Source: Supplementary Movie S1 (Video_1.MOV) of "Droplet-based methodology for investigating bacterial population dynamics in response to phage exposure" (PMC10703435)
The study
The authors trap picoliter water-in-oil droplets containing E. coli in a microfluidic chip and film them by fluorescence time-lapse microscopy, with or without phage (T7, MS2 or Qβ), to follow bacterial population size.

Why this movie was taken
It is the condition without phage. One droplet of nutrient-rich LB medium holds E. coli with a constitutively expressed chromosomal gfp (Superfolder GFP); the strain is probably TB193 F+, though the caption does not name it. Droplets were loaded aiming at 10 to 40 cells each, in traps 60 µm wide, with a droplet height of 15 µm, at 30 °C without shaking. Greyscale is GFP fluorescence, which comes from the bacteria, taken with a 40× objective at a single plane about midway through the droplet; cells away from that plane are out of focus. Images were taken every 3 min, and out-of-focus frames may have been left out. The printed clock runs from 15 to 382 min. Scale bar 10 µm.

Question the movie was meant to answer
What happens over several hours to the number, brightness and arrangement of the bacteria in a droplet when no phage is added?

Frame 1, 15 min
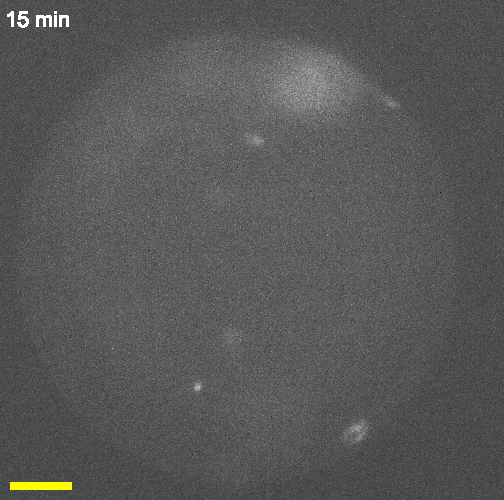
The droplet is a closed culture of tens of picoliters: a small founding population of E. coli swims or drifts in LB medium, walled off by oil. Each cell takes up amino acids and other nutrients, elongates as a rod and divides in two, and none can enter or leave. Because each carries gfp on its chromosome under constitutive expression, every daughter keeps making Superfolder GFP, so total fluorescence should roughly follow biomass, although GFP per cell can also shift with growth rate and oxygen. With no phage to lyse cells, the experiment asks how far this population grows, and how it arranges itself, before nutrients, oxygen or waste limit it.

At 15 min the population is sparse and dim. Only about half a dozen bacteria or blurred signals stand out: a compact spot that may be a rod seen end-on, a short rod-like cell at the oil interface, a ring-like signal near the edge that is probably a defocused cell, and fainter smudges. The broad glow near the edge probably comes from one or more cells well outside the focal plane, so the true count is likely higher and could still match the intended 10 to 40. The cells lie scattered, with no resolved cluster. A single frame cannot show whether they are already growing or still in lag after loading.

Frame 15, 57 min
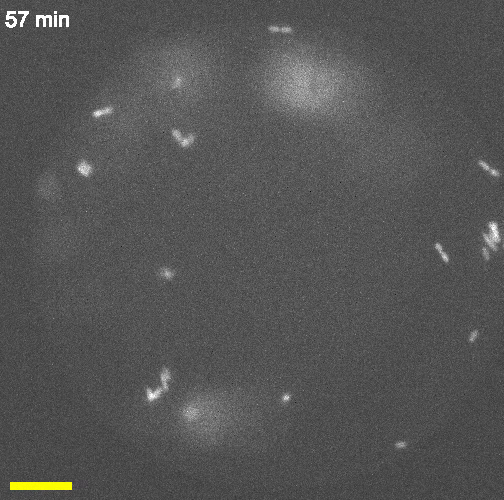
The bacteria are probably past any lag and dividing. Several rods now show a dim notch at midcell, as expected when the FtsZ-guided division machinery closes a septum. Others form V-shaped pairs, probably sisters still joined at their new poles and bent into a hinge. Around 15 to 20 cells can be picked out, but division alone cannot explain the rise. Most of it came in the first 20 minutes, faster than E. coli typically doubles in LB at 30 °C, so cells moving into the focal plane must account for much of it.

Many single cells and pairs change places between images, so they drift, swim or do both. Others do not: three rods kept the same sites from 24 to about 36 min, and a site near the edge that now holds a hinged pair has been occupied since about 45 min. Some cells are therefore probably tethered to a surface near the focal plane. Small groups also form, notably at the oil interface, probably because sisters separate slowly or cells gather there. The broad glow near the edge has stayed put and been joined by others, suggesting cells settled above or below the plane. The cells are still far from crowded.

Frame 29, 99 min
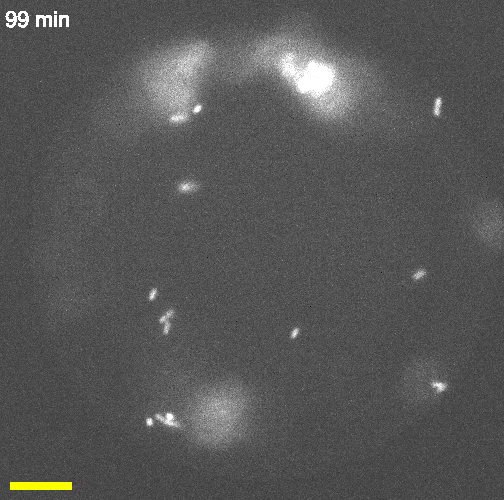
The population is probably still growing, but much of the gain now sits in clusters outside the focal plane. The two neighbouring out-of-focus groups near the edge brightened over most of the interval, and one now shows a dense, lobed core, so the broad glow there comes from many cells rather than one or two. Daughters probably stay beside their mothers while other cells join. The sharp rise after 93 min is too fast for division alone, so part of the clump probably moved toward focus or merged with neighbours. What holds it is unseen: adhesins such as antigen 43, or F pili if the strain is F+, are possible.

The planktonic cells turn over without clearly increasing in the plane. A file of rods along the oil interface persisted for about 20 minutes, then broke up and dispersed, so that association was loose. Diffusion alone could carry a cell over 10 µm in 3 min, so this mixing does not prove swimming.

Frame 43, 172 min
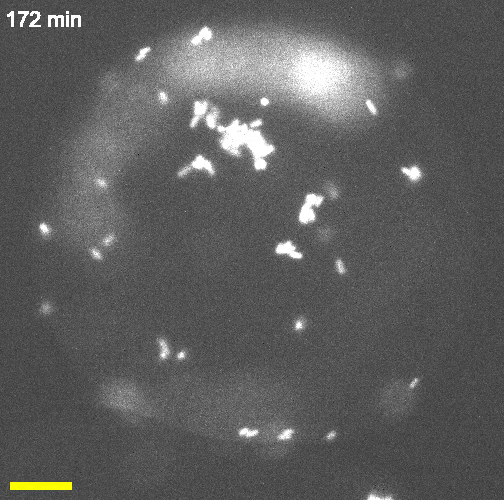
The population has grown clearly, and more of it now lives as aggregates inside the droplet edge. Against one small cluster, some pairs and a few single rods in sharp focus at 99 min, an irregular clump nearly 10 µm across now lies inside the interface, with several groups of a few cells around it. By 138 min a ragged group of rods already hung at this place, but the culture was not recorded between 138 and 172 min, so the clump's enlargement was not seen. GFP summed over the droplet has about doubled in these 73 min. Since bright clumps saturate, that is a minimum, and one to two divisions per cell would fit; clumps drifting into the plane add to the local gain.

The bright core seen at 99 min soon lost its compact form, and separate clumps came into focus within minutes. This supports focus or movement, rather than growth, as the cause of that earlier jump. Rods meet at many angles, sometimes with gaps between them, so cells probably stick after colliding as well as staying with sisters. The edge groups now form an almost continuous arc. The opposite group, still compact at 138 min, has faded and spread, probably by dispersing or moving deeper. Isolated rods are also brighter than in the first half hour, so each cell probably holds more GFP. Nothing suggests the culture has stopped growing.

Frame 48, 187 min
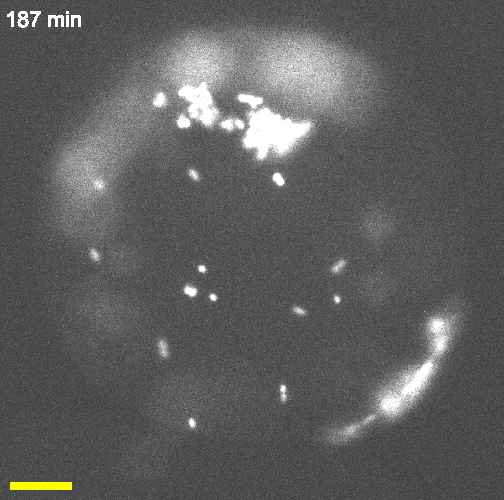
The bacteria are mostly rearranging, because 15 min is probably less than one doubling in LB at 30 °C. The main clump first compacted, then joined neighbouring groups, loosened into a chain and re-formed as a dense mass about 10 µm across with a separate group beside it. Such reversible shape changes suggest flexible, partly breakable contacts between cells. The small groups across the droplet left view; they may have merged or drifted out of plane.

A bright crescent roughly 30 µm long now follows the opposite interface. It built up within about 6 min, so division cannot have made it; aggregates probably moved along the interface or into the plane. Refraction at the curved interface may stretch it.

At least three single cells held position throughout, and another stayed put while turning, like the fixed rods of the first hour. These are probably tethered, while other planktonic cells still turn over.

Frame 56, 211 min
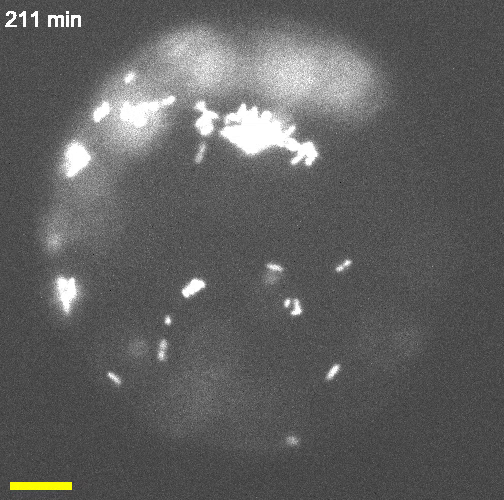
The bacteria keep growing while their looser aggregates are redistributed. Growth shows best in cells that stay put: one bright spot has enlarged in place into an elongated group of about 3.5 µm, and a stationary rod nearby now shows a midcell notch. Summed GFP took about 50 min to double between 60 and 138 min and is now rising more slowly, so a division at these two sites in 24 min is possible but not expected of every cell, and the spot may instead have captured a neighbour.

The crescent resolved within 3 min into separate groups along the interface, then dispersed by 199 min; new clumps appear along the opposite side by 211 min. These moves are too fast for growth. Around 199–202 min a curved outline, probably another droplet or a bubble, lay alongside, and cells appeared beyond the earlier edge. By 205 min the outline was gone and the droplet's lower margin had moved inward by about 3 µm, so droplet deformation and flow probably helped stir the cells.

The two main clumps rounded up, then joined by 208 min; most cells in the plane now form one mass with a trailing branch and a side group. They stayed nearly in place throughout, so cohesion, and perhaps anchoring, resists this stirring.

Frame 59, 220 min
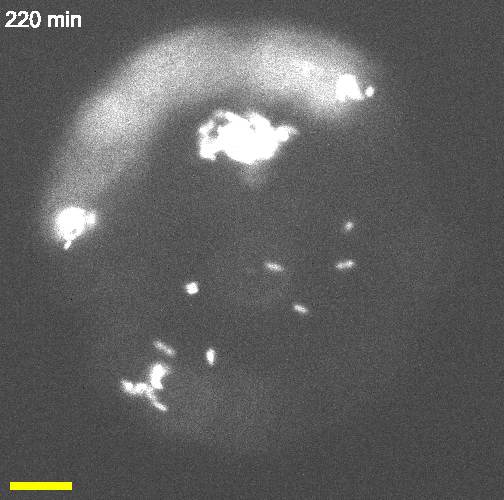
The bacteria are mostly exchanging partners, as 9 min is well under a likely doubling time. The main mass loosened and linked to its side group, contracted into a compact body, then rounded again with a gap-containing loop of cells on one flank, probably the captured side group. Its core held throughout, so contacts there outlast those at its fringe.

At the interface, clumps gathered on one side by 217 min, but at 220 min two dense groups lie far apart with a continuous out-of-focus arc between them. A branched group about 8 µm across also appeared within 3 min on the opposite side, so it drifted in or assembled from existing cells.

The elongated group I offered as evidence of growth turned, separated into two parts and is again a compact spot: it may have shed daughters, but a transient capture fits equally well. Nearby, several single rods remain in place, one pivoting, which supports tethering; a small cluster there gained cells and then shrank to one rod.

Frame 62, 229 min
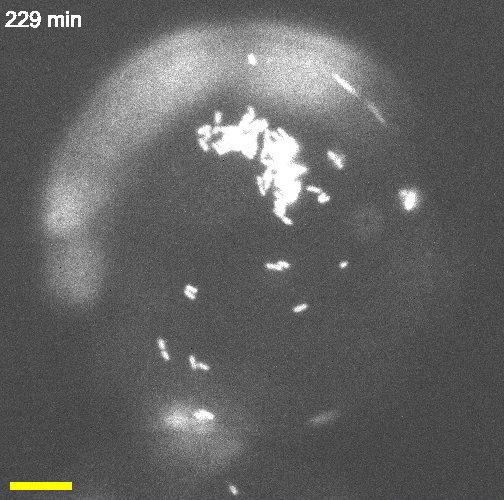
The tethered bacteria now give the clearest evidence so far of growth. The notched rod became two separate cells, and by 229 min only one short cell remained, so its sister probably detached. Nearby, two more single rods became hinged pairs, one after its daughters briefly lay side by side, and a third acquired a partner. Several such changes at fixed sites are hard to explain by capture alone, though sharper focus helps reveal them. Tethered cells can probably seed the planktonic population this way.

The suspended mass opened rather than simply grew: rods splayed from its fringe by 226 min, then it extended into two lobes, with a new arm toward the droplet centre. One flank kept its place. Such an extension within 3 min requires unfolding or capture of drifting cells. Interface groups, including the branched one, again scattered within minutes, while neighbouring outlines and cells beyond the droplet at 223 min suggest renewed disturbance. The out-of-focus arc persists, a more stable reservoir of cells.

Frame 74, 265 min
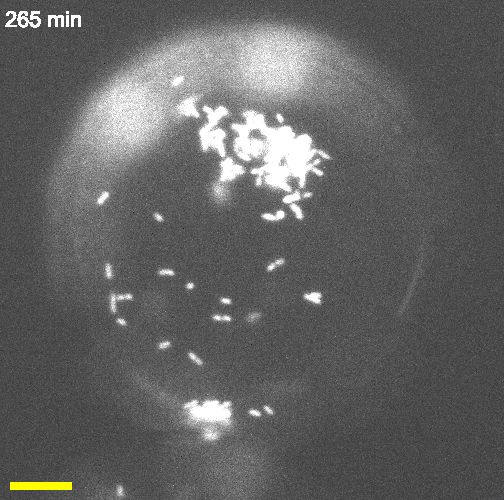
The droplet's growth now seems to be slowing, while its bacteria increasingly live as residents of fixed sites. The 36 min allow for a good part of a doubling at the earlier pace, yet summed GFP has hardly changed since about 229 min, including in the out-of-focus arc, where the signal does not saturate. Saturated clumps could hide some gain, and bleaching could offset some new GFP, but the usual limits of a closed culture (nutrients, oxygen or acid) are the likelier brake.

Single rods and pairs away from the clumps rise from about seven to roughly fifteen, several keeping their places from about 247 min onward. Two hinged pairs were single rods by 232 min, and one then elongated again, so division and release of daughters have not stopped. Neither site has rebuilt a lasting pair by 265 min, however, and many newcomers probably settled from elsewhere.

The main mass also stayed in place while its shape changed; by 265 min it had opened into a wider network with gaps and protruding rods. This late spreading mainly reflects flexible contacts. Prolonged anchoring in focus suggests attachment to a nearby surface, although that is hard to reconcile with a truly midheight plane.

At the opposite interface, a clump gathered by 241 min and held for about 10 min, then spread along the edge, left focus by 262 min and was back by 265 min. The out-of-focus reservoir persists, redistributed along its arc.

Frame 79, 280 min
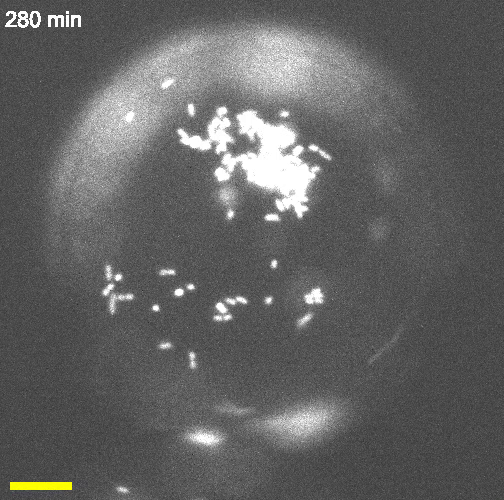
The fixed sites are now gaining bacteria by capture faster than by division, as 15 min is less than one likely doubling. Small clusters appeared beside tethered rods at 268 and 271 min and were gone within minutes, but a spot next to one such visit stayed from 274 min onward, so passing clusters probably shed members that stick. A hinged group became a rosette of about five cells between 277 and 280 min, too quickly for division. Release continues too: one tethered pair was reduced to a single short cell by 274 min. Another rod now shows a clear midcell gap, consistent with septation.

The main mass closed its internal gap by 271 min, then absorbed the separate cells at its lower fringe, while its other flank stayed open and branched.

The opposite interface clump remains a loose gathering: it blurred along the edge at 268 min, re-formed, and by 280 min had lost its focused core. The main mass stayed sharp, so local movement is more likely than a focus shift.

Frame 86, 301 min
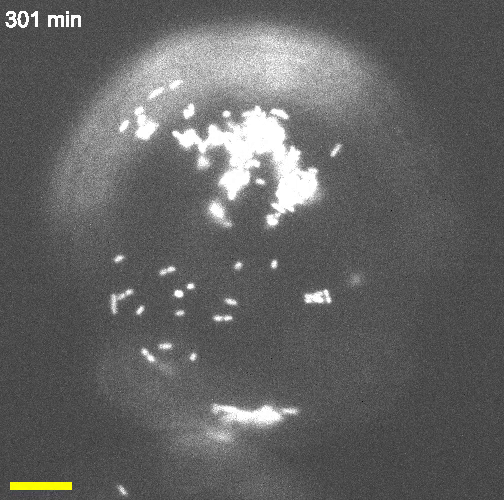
The bacteria on fixed sites are roughly balancing gain and loss, as 21 min is less than a likely doubling. One tethered rod now has a midcell notch, consistent with septation, while a pair nearby was down to one cell by 292 min. The branched group near the side interface shrank to a two-rod V between 298 and 301 min, so several contacts there broke within minutes. The rosette, by contrast, has held its site throughout and lengthened into a row, by rearrangement, growth or capture.

The main mass reopened into an arch around a deep gap. Its inner lobe blurred at 298 min while neighbouring cells stayed sharp, so that part probably swung out of the plane while still attached elsewhere. Most fixed cells blurred together at 295 min, suggesting a shared surface and a brief focus change.

Loose groups keep circulating: a crescent came and went around 286 min, a clump joined the rods near the reservoir by 301 min, and a strand about 14 µm long now follows the opposite interface.

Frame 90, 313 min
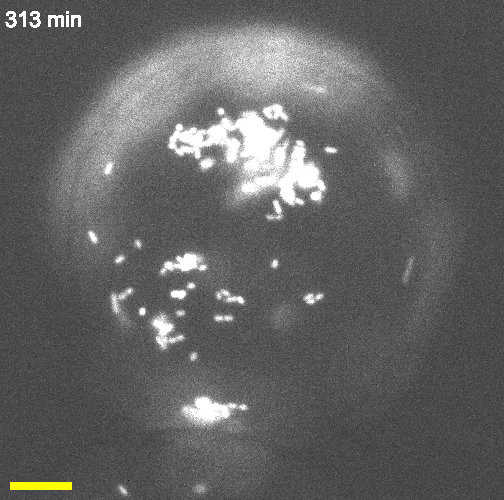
The bacteria are mostly trading partners, as 12 min is well under a likely doubling. Circulating clumps seem to supply the fixed sites. Small clusters passed among the tethered cells at 304 min, and one tethered rod had gained a small group by 307 min that stayed attached. Another pair gained a cell by 310 min, then by 313 min a clump had joined it, making a group about 7 µm long. A nearby cluster seen at 307 min was gone by 310 min, so many contacts fail.

The row derived from the rosette lost about half its cells by 304 min, although its base held through later visits. Its earlier lengthening therefore probably reflected loosely captured cells rather than growth.

The main mass kept its two anchored flanks, but its inner lobe left focus by 304 min. A blurred arm bridged the gap at 313 min; the lobe may have swung back, or a drifting clump may have docked. Clumps at the opposite interface came and went twice, while the reservoir arc persisted.

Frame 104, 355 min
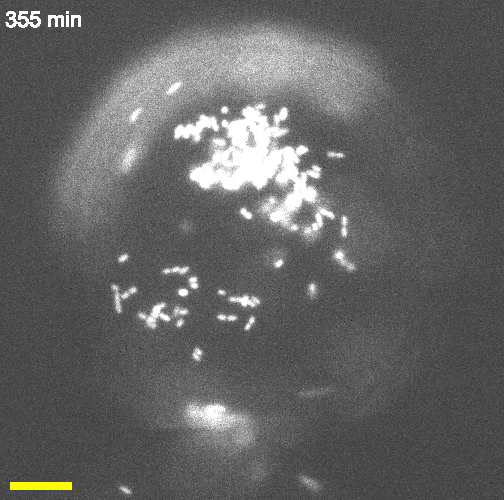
The bacteria have had most of a doubling time at their earlier pace, but the droplet as a whole shows no such gain: summed GFP stays level, and the unsaturated out-of-focus arc does not brighten. Growth is therefore probably slow or nearly over for many cells, although saturated GFP hides any gain inside the main mass and bleaching could mask some synthesis.

The main mass first changed by rearrangement. Its blurred arm became a second lobe by 319 min and fused with both flanks by 328 min, too fast for growth. The mass then stayed compact and cohesive until 340 min, covering about a third more of the plane than at 313 min; lobes swinging into focus explain much of that, and division may add some. By 349 min it was opening again, and it now sends a looped branch of rods toward the droplet's middle.

The tethered cells kept their sites. The large clump at one pair was gone by 316 min, so that docking failed; the V-shaped group left there straightened into a row of about three cells by 349 min, consistent with slow division. Another spot has stayed single throughout, either shedding daughters or not growing. At 328 min these cells blurred while much of the mass stayed sharp, so my shared surface may be tilted, or the mass may span more depth.

The opposite interface clump scattered by 319 min, regrouped at 322 min, blurred, and was compact again at 334 min, while the reservoir retreated along one side.

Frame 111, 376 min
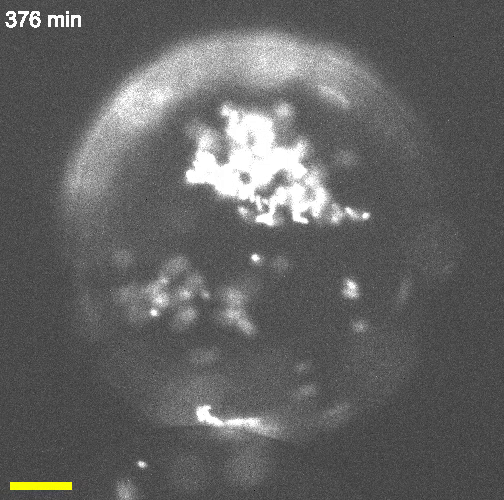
The bacteria are mostly rearranging and exchanging partners, as 21 min is less than a likely doubling. The main mass lost its looped branch by 358 min, then a flank lobe peeled partly away and rejoined, so that by 370 min cells enclosed an internal gap. Two gaps persist at 376 min. Its overall site held, consistent with durable anchors and flexible links between cells.

The tethered cells mostly kept their positions, and some lost borrowed partners. Two neighbouring pairs gained extra cells at 355 min and met a passing clump at 358 min, but each was a pair again by 361 min, so that contact failed. The row of about three cells, by contrast, kept its cells through 373 min apart from brief visitors, which fits sisters that stayed attached after division better than loose capture.

At 376 min the fixed cells blurred together while rods at the mass's inner fringe, previously hazy, sharpened. A focus change fits best, and it supports a mass extending several micrometres in depth, above or below the surface-bound layer. The opposite interface group faded by 361 min and re-formed as a strand by 370 min. Summed GFP is still level, so these exchanges are going on in a population that is gaining little biomass, if any.

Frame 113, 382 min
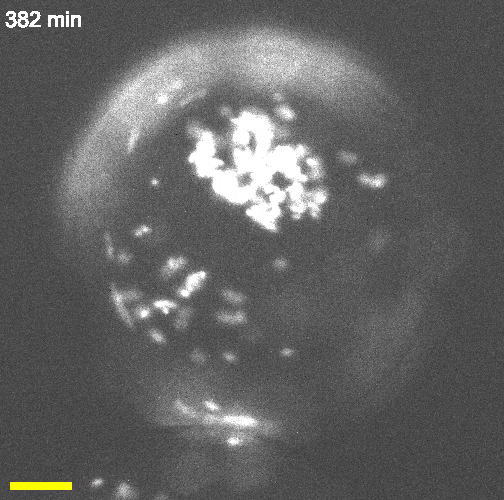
The bacteria are mainly shifting contacts, since 6 min is far below a doubling time, but the droplet now holds many more of them than at the start. At 379 min the blurred residents resolved into rods and pairs at the same sites, confirming that 376 min was mostly a focus change. Roughly 25 single cells and small groups then stood outside the main mass, against about half a dozen at 15 min. By 382 min the residents were blurring again. Several singles on one side were gone, so they were probably planktonic, while two neighbouring tethered cells joined into a group, probably by capturing a passing clump.

The mass lost its trailing arm by 379 min, and a hooked group near that flank may be its detached tip. It is now an open network 20 to 25 µm across that fills about four times the in-plane area it had at 172 min. Early division probably supplied most of the cells and adhesion kept them together. Summed GFP, about five times that at 57 min, has nevertheless been level since roughly 229 min. Growth has probably slowed strongly or stopped, but saturation inside clumps, hidden cells and bleaching leave some growth possible. No lasting collapse appears.

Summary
The droplet is a closed culture: each E. coli takes up nutrients from LB, makes GFP and divides, and oil keeps its daughters inside. At 15 min only about half a dozen dim signals were visible, plus an out-of-focus glow. By 57 min notched rods and hinged pairs suggested division, and a few rods already held fixed sites. Summed GFP doubled in about 50 min between 60 and 138 min. After an unrecorded gap from 138 to 172 min, the population had clearly grown and formed clumps, the largest nearly 10 µm across. From about 187 min three populations coexisted: planktonic cells and loose groups that circulated within minutes, rods probably tethered at fixed sites, and a cohesive mass that repeatedly opened and closed without leaving its place. An out-of-focus arc of cells formed a fourth, longer-lasting reservoir. At 229 min changes at several fixed sites gave the best evidence of division and daughter release, although passing clumps also exchanged cells with these sites. From about then summed GFP stayed level to the end, while cells kept rearranging. By 382 min the mass was an open network 20 to 25 µm across. Division, mostly in the first four hours, probably supplied the gain, while adhesion and movement arranged it.

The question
The movie answers this largely. Bacterial number rises clearly, from a few scattered signals at 15 min to a large mass and many outlying cells at 313 and 382 min, with no lasting collapse. The final number cannot be read, because cells overlap or lie outside the plane. Summed GFP rises about fivefold from 57 to 229 min, a minimum because clumps saturate, then is flat for the last 150 min. Single rods become about twice as bright between the first half hour and roughly 135–190 min, then stay similar. The background outside the droplet does not change, so rescaled display is not the cause, though focus may contribute; brightness inside clumps is hidden. Arrangement is answered best: scattered cells become an uneven population of aggregates, fixed cells and interface groups (187, 229, 313 and 382 min). The paper's MS2 and Qβ movies also show clumps, but one phage-free droplet cannot show how typical these details are.

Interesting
1. The aggregates are cohesive yet flexible, opening and closing within minutes. F pili (if the strain is F+) or antigen 43 could link cells; both promote cell-cell contacts in other E. coli cultures (PMC5371073, PMC10269875). I am confident of the rearrangement, but the adhesin is a guess. Strains lacking F or *flu*, compared in identical droplets, would test it.

2. Some rods keep their sites while gaining and losing partners, so tethered cells may seed the planktonic population. I am fairly confident of attachment, less so of seeding, because capture also occurs. Faster z-stacks with lineage tracking, plus a *fimH* mutant, would separate these and locate the surface.

3. GFP stops rising at about 229 min, well before the movie ends. A droplet of roughly 60 pL holds only about 60 cells at 10⁹ per mL, so a few doublings could exhaust its nutrients or oxygen. Acid is another candidate: it arrested E. coli MG1655 in droplets of glucose medium (PMC6990587). I am fairly confident that growth slowed, less that it stopped, because saturation and bleaching could hide some. Steady water loss is unlikely to explain it: the lower edge moved inward partly before 140 min and abruptly at about 205 min, after a neighbouring outline came alongside, then stayed put. Unsaturated z-stacks with an oxygen or pH dye would test the cause.

